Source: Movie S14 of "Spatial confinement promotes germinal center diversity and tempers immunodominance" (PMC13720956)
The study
The authors ask what spatial confinement of GC B cells does for the antibody response, comparing control mice with mice lacking parts of the Gα13–Arhgef1 signalling pathway. Immunized popliteal lymph nodes are explanted, kept warm and perfused, and imaged by multiphoton microscopy.

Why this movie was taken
It shows a control (Arhgef1+/–) node, for comparison with Arhgef1–/– movies. Tamoxifen-induced Aicda-CreERT2 switches on the Confetti reporter, marking GC B cells in random colors: RFP red, YFP green, GFP cyan, CFP blue. Second harmonic signal is also blue. Macrophages can autofluoresce in several channels. Dye-labelled naïve lymphocytes, transferred 24 h before imaging, are gray/white. The paper identifies GCs as clusters of reporter-positive cells. Single panel, no tracks drawn; 60 µm stack about every 35 s for about 63 min; clock in min:sec; scale bar 50 µm.

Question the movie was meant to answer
Where are the Confetti-labelled cells and the transferred naïve lymphocytes relative to each other, how do they move, and how do their size and shape compare?

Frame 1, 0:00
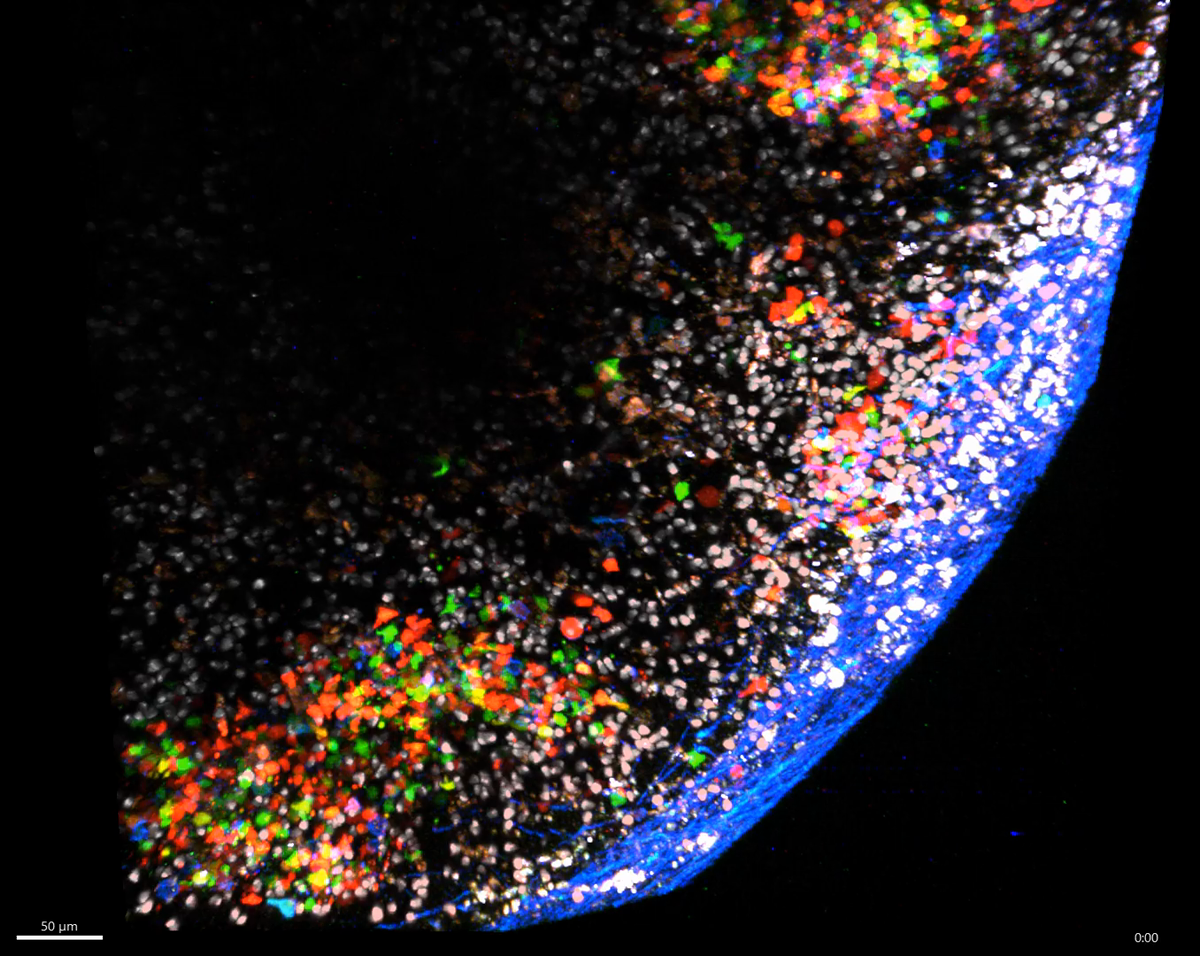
This is the outer cortex of an immunized lymph node, bounded by a collagen capsule seen by second harmonic signal. Within B cell follicles, activated B cells form GCs, where they proliferate, mutate their antibody genes with AID (encoded by Aicda) and compete for antigen and T cell help. Naïve lymphocytes keep recirculating through the surrounding tissue. In earlier work, S1PR2 signalled through Gα13 and Arhgef1 to RhoA, restraining GC B cell migration and holding the cells in the low-S1P follicle centre. This control node keeps a working Arhgef1 allele, so it shows where cells sit and move when that pathway is present.

At the start, confinement looks established. Confetti-positive cells pack into two large GCs, with a smaller cluster beneath the capsule, and each mixes several reporters, as random recombination in many cells would produce. Naïve cells fill the cortex around them and are thinner within the large clusters; those overlying Confetti cells may lie at another depth in the 60 µm stack. Many GC B cells look larger and more angular than the small, rounded naïve cells, as expected of activated blasts. The few bright cells outside clusters could be emigrants or, where branched, autofluorescent macrophages. Motility cannot be judged yet.

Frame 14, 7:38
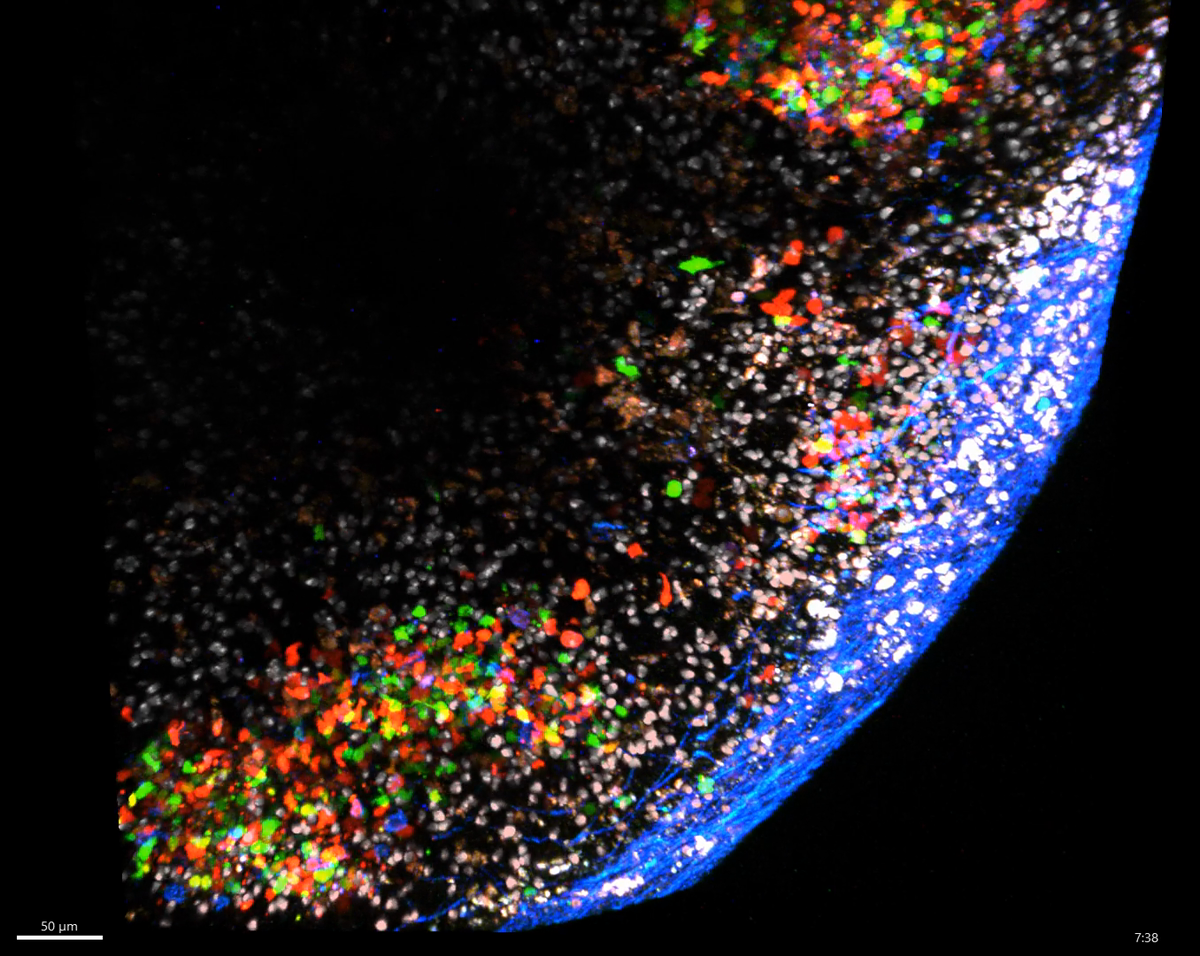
The GC B cells are active yet stay collectively confined. Within both large GCs, the reporter mosaic rearranges and cells shift between angular, elongated and rounder shapes, consistent with amoeboid crawling, while cluster borders hardly move. Confinement here therefore does not mean immobility; cells probably turn back or exchange places at the edge.

Outside the GCs, behaviour varies. A small YFP-positive cell comes into view in the naïve-cell zone near the lower GC at about 3:30 and crawls some 30 µm farther from that GC by 7:38 (7–8 µm/min), so a cell can head away even in a node with Arhgef1; where it came from is not seen. A YFP-positive cell between the upper GC and the subcapsular cluster repeatedly reshapes and shifts about 20–25 µm. Near the lower GC, what looked like one RFP-positive body becomes two, one elongating away; overlapping cells may have separated, and division is not established. Some other isolated Confetti cells barely move.

Naïve lymphocytes stay smaller and rounder, and their local pattern changes. Fewer overlie the subcapsular cluster while deeper-lying collagen strands also change in visibility, so depth drift may explain this better than naïve-cell departure.

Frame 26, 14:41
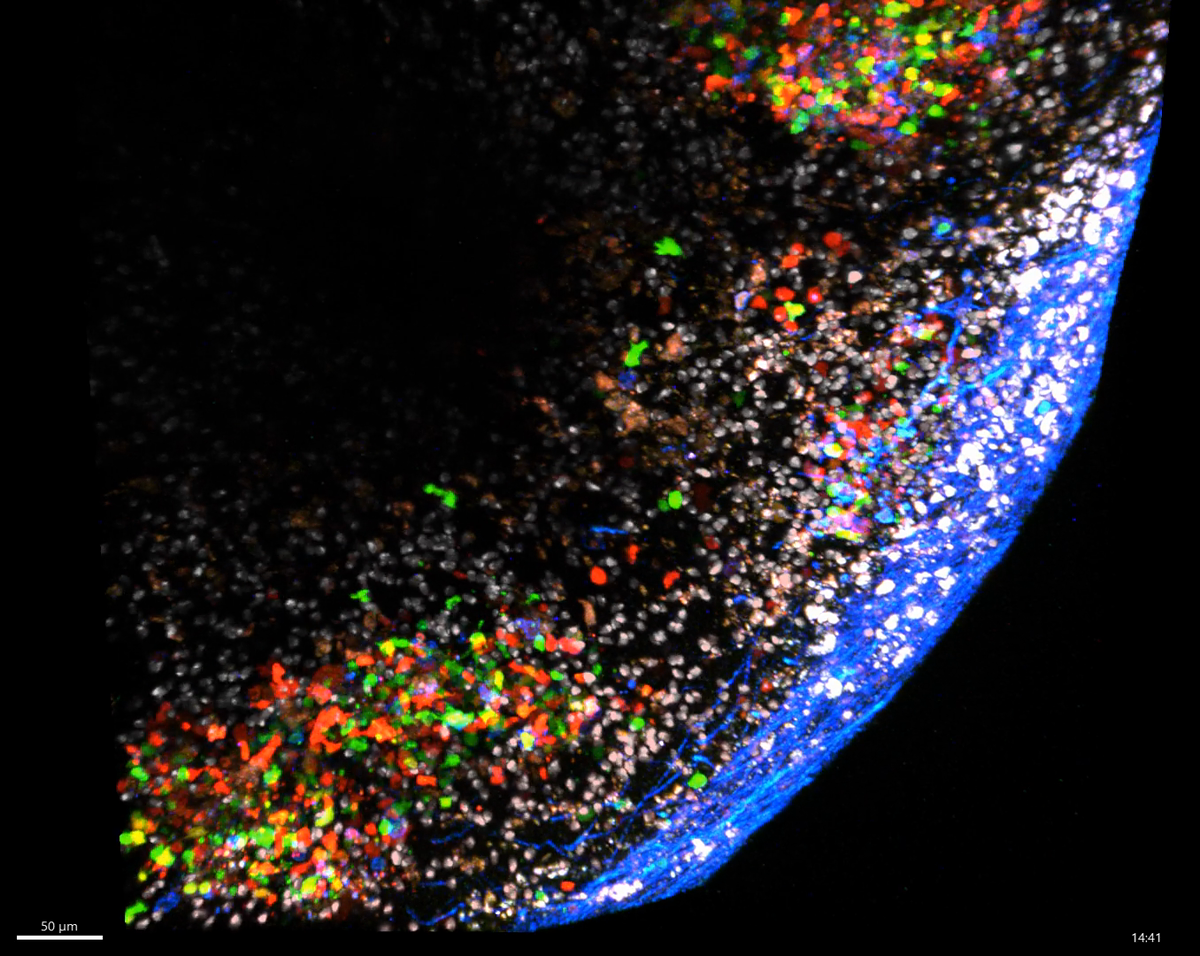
The GC B cells remain confined as groups while they crawl. In the lower GC the mosaic keeps reshuffling and many RFP- and YFP-positive cells stretch against their neighbours, yet no stream of cells leaves.

The clearest traveller reverses. The small YFP-positive cell that had been crawling away slows at 8–9 min, turns near 9:30, then covers about 43 µm in 5 min (roughly 8 µm/min) and comes to within about 15 µm of the GC border. Chemoattractant or S1PR2–Gα13 signalling could guide such a turn, but one track cannot show guidance, and another small YFP-positive cell at the border does the opposite, edging about 10 µm outward and then lingering. Farther out an irregular YFP-positive cell appears near 11 min, close to where a similar cell faded at about 5 min, so it probably left the imaged depth and returned.

Between the upper GC and the subcapsular cluster, the YFP-positive cell extends, then shortens and shifts another 20 µm. A neighbouring RFP-positive group rounds up, while brownish autofluorescent cells, probably macrophages, stay nearly fixed. Naïve lymphocytes remain smaller and rounder and are thinner over the GCs than around them, suggesting separation persists despite motility on both sides, though bright GC B cells may hide some.

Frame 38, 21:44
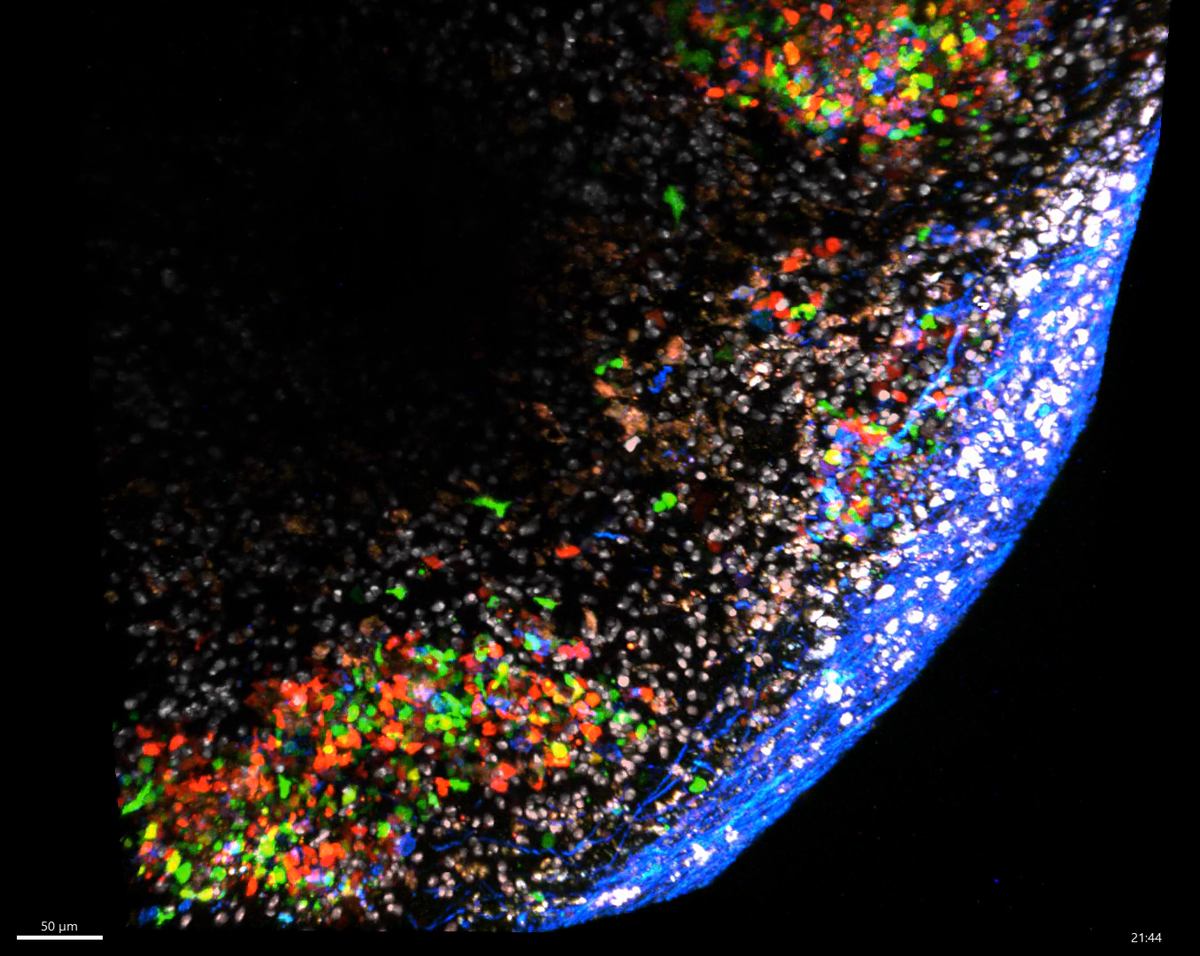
The GC B cells keep exchanging positions inside stable cluster borders, while the few Confetti-positive cells outside wander without a common direction. The irregular YFP-positive cell beyond the lower GC elongates to 30–35 µm with its body leading and a thin tail trailing, then shortens, advancing nearly 30 µm (about 4 µm/min) roughly parallel to the border. In other lymphocytes, RhoA-driven myosin contraction pulls in such tails, a step Arhgef1 could support here.

The small YFP-positive cell that had come back to the lower GC does not enter. It comes closest near 19 min, then edges outward again while sliding about 20 µm along the border. This weakens the suggestion of guided return. Of the two YFP-positive cells between the large GCs, one moves about 25 µm toward the upper GC while the other shifts away and dims. An RFP-positive cell above the lower GC creeps about 20 µm along its flank. Another RFP-positive cell brightens gradually in the naïve zone, probably rising from deeper tissue rather than exiting the GC.

Naïve lymphocytes, compact and about 5–6 µm wide, still surround the GCs.

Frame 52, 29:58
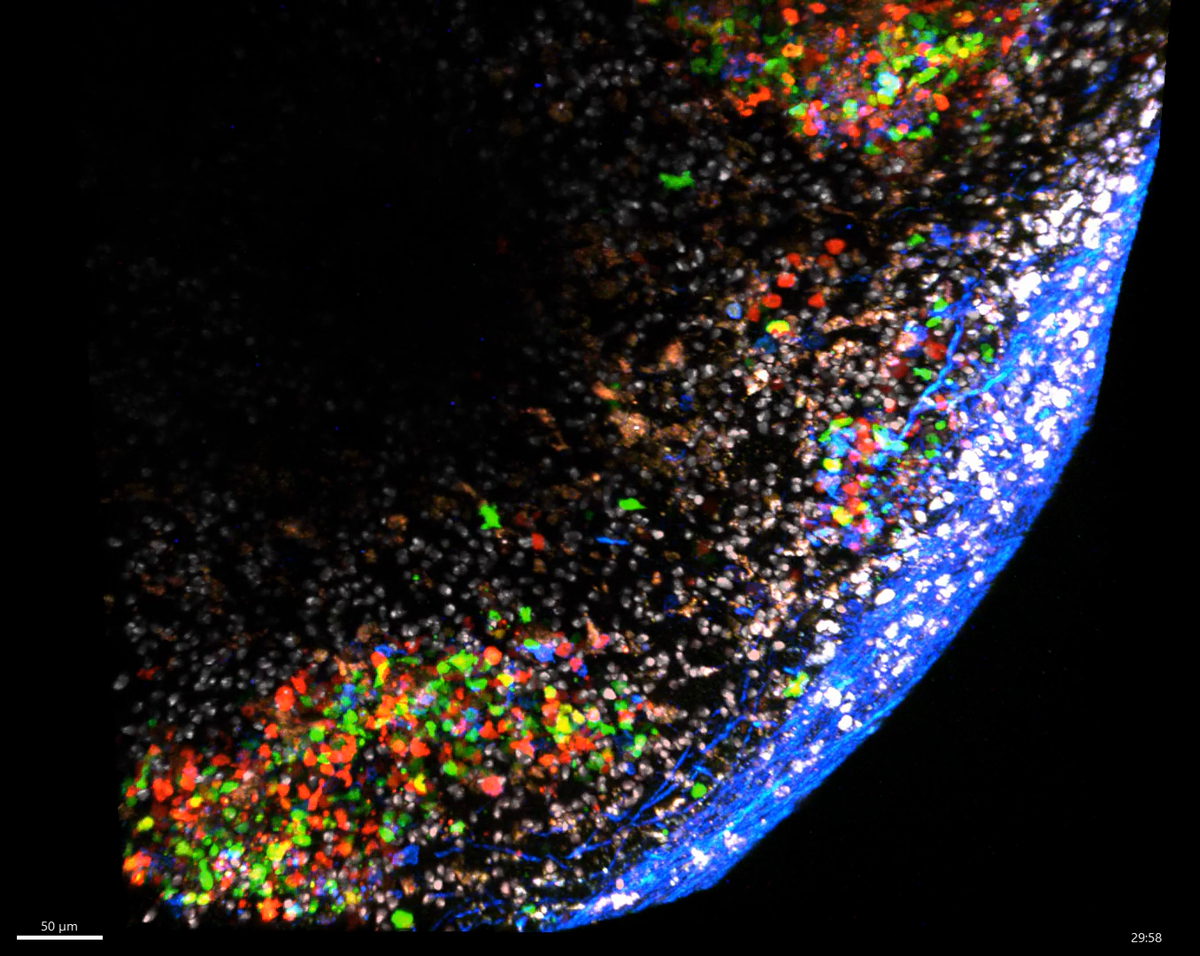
The GC B cells still confine themselves by turning over position inside fixed borders, and the cells outside now show that changing shape is not the same as travelling. By about 24:40 the irregular YFP-positive cell beyond the lower GC stretches to roughly 40 µm, then shortens within about a minute and ends less than 10 µm from where it began. It probably extended and lost grip, or probed its surroundings, before pulling back.

A nearby RFP-positive cell creeps about 15 µm toward it, mostly in the first 4 min, then rounds up and stalls; contact cannot be resolved. The YFP-positive cell nearer the subcapsular cluster covers about 20 µm (2–3 µm/min), while the one below the upper GC shifts back and forth, ending only slightly closer. Other isolated cells vanish or appear abruptly, more likely through depth changes than GC traffic.

The RFP-positive group near the subcapsular cluster loosens into separate, rounder cells. Naïve lymphocytes remain small and sparse within the large GCs.

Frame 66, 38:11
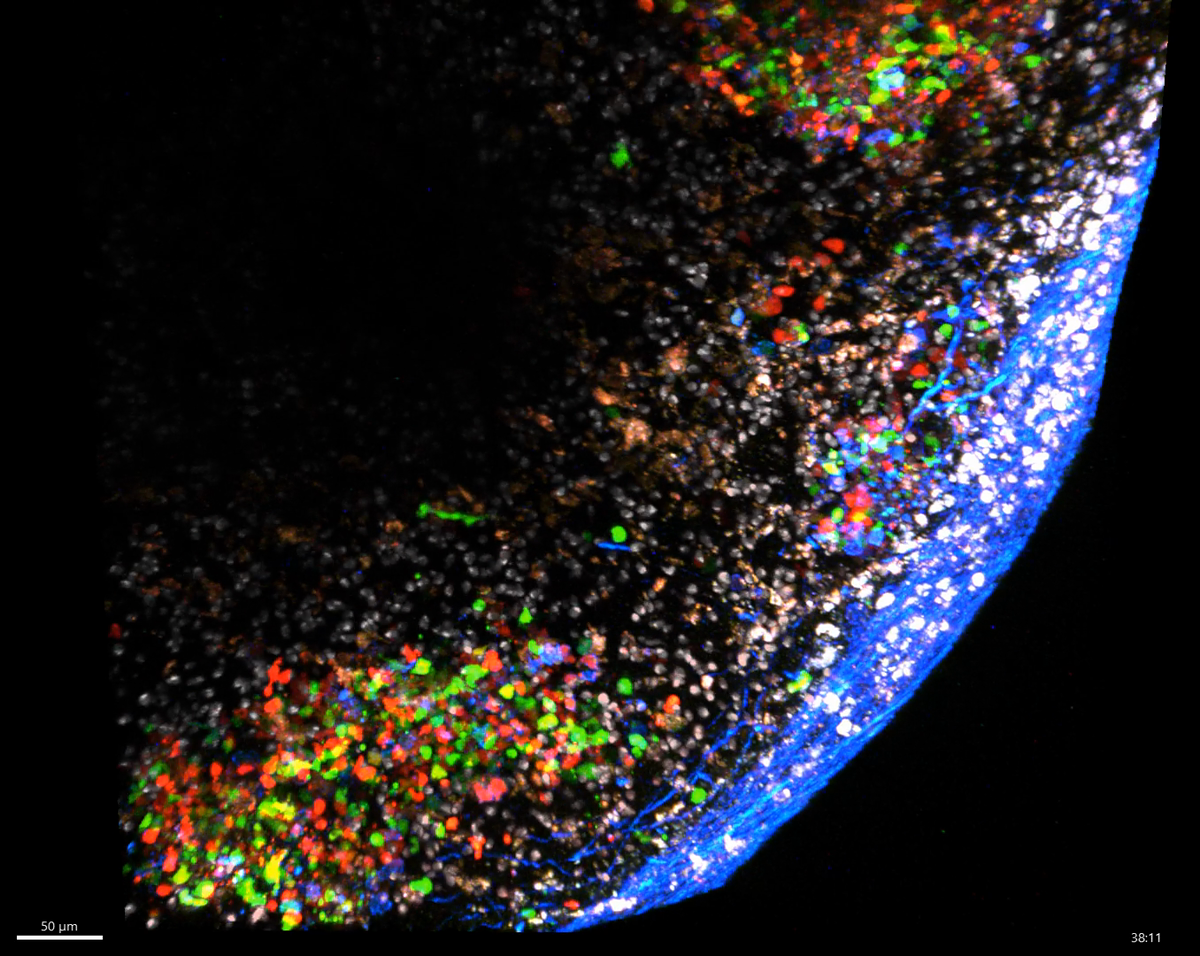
The GC B cells stay gathered within the same two large territories while their neighbours change, and the cells outside show how front and rear can move out of step. The irregular YFP-positive cell beyond the lower GC stays compact until about 33 min. Its front then pushes about 30 µm along the GC's flank in 5 min, back the way the cell had advanced between 15 and 21 min, while the rear follows by only about 10 µm, so the cell stretches from about 15 to 36 µm end to end. Most of the cell body has shifted some 20 µm, but the step is not complete while the rear still holds. Adhesion or a narrow gap could hold it, and this cannot be pinned on Arhgef1, which this node still has.

Below the upper GC, the other YFP-positive cell travels about 30 µm by 34 min (roughly 7 µm/min), mildly away from that GC. It then forks, stalls and rounds up, perhaps choosing between paths. Its drift further weakens the idea of guided return.

The RFP-positive neighbour of the stretched cell fades in place, probably leaving the imaged depth. Naïve lymphocytes remain small and round, mainly outside the GCs.

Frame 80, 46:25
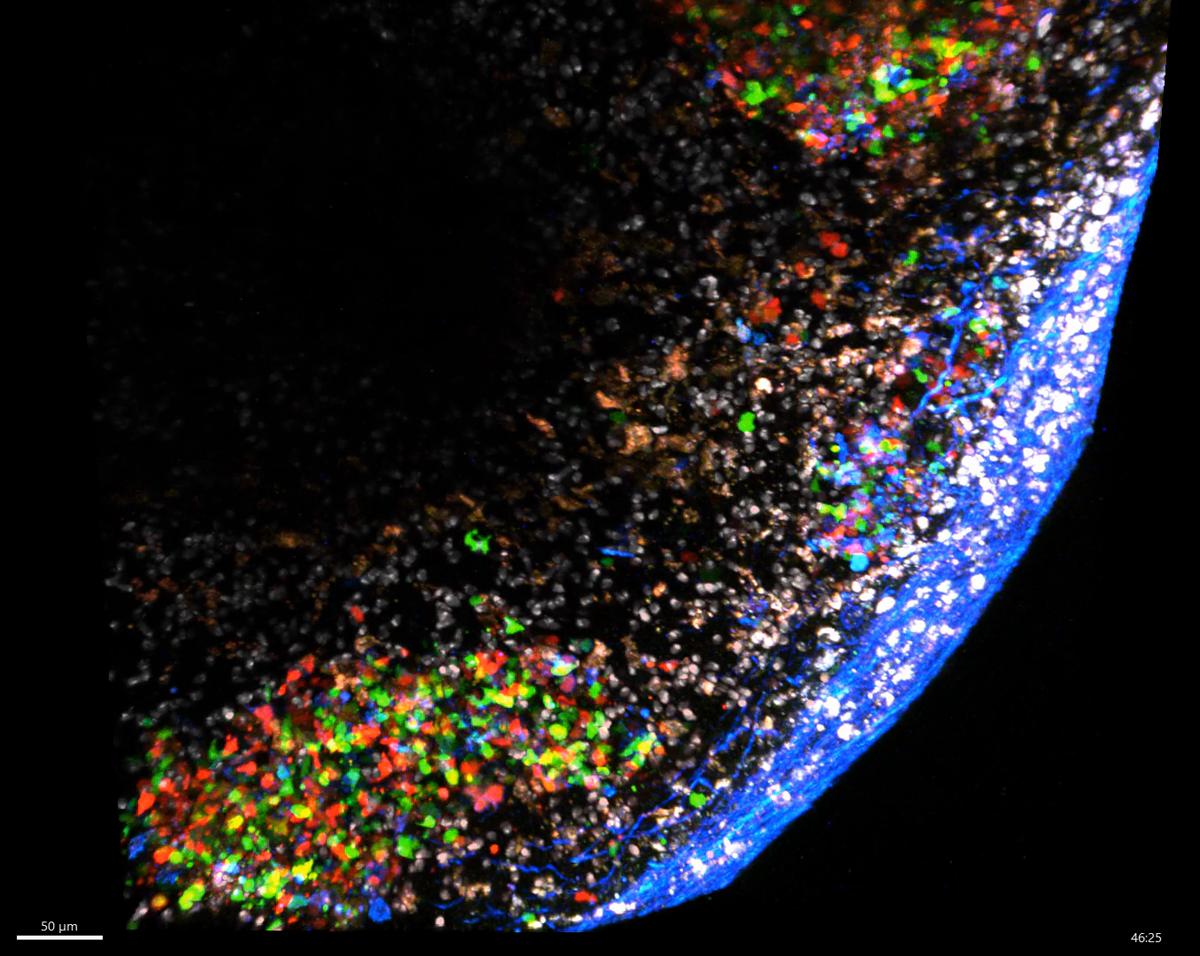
The GC B cells keep reshuffling within stable territories, while a cell outside abandons its step. The extended front of the irregular YFP-positive cell beyond the lower GC snaps back by about 16 µm in the first 70 s, while its rear stays put. The front keeps drawing in, the cell is compact by about 42 min, and its body is back within about 5 µm of where the extension began. The cell's anchor was therefore its rear: the new front probably gripped poorly and actomyosin contraction pulled it home, as in the stretch and recoil near 25 min. The cell then sprouts and withdraws short forks and drifts only about 10 µm toward the border, perhaps repolarizing.

Just outside that border, one YFP-positive cell becomes angular but lingers. The YFP-positive cell below the upper GC shifts about 20 µm farther away before fading near 45 min. At about the same time a bright YFP-positive cell appears within 2 min, some 50 µm from the subcapsular cluster and far from any cell followed so far, and an RFP-positive cell emerges in the naïve zone without a path from the GC; depth changes probably explain all three. Naïve lymphocytes remain small, rounded and mostly outside the large GCs.

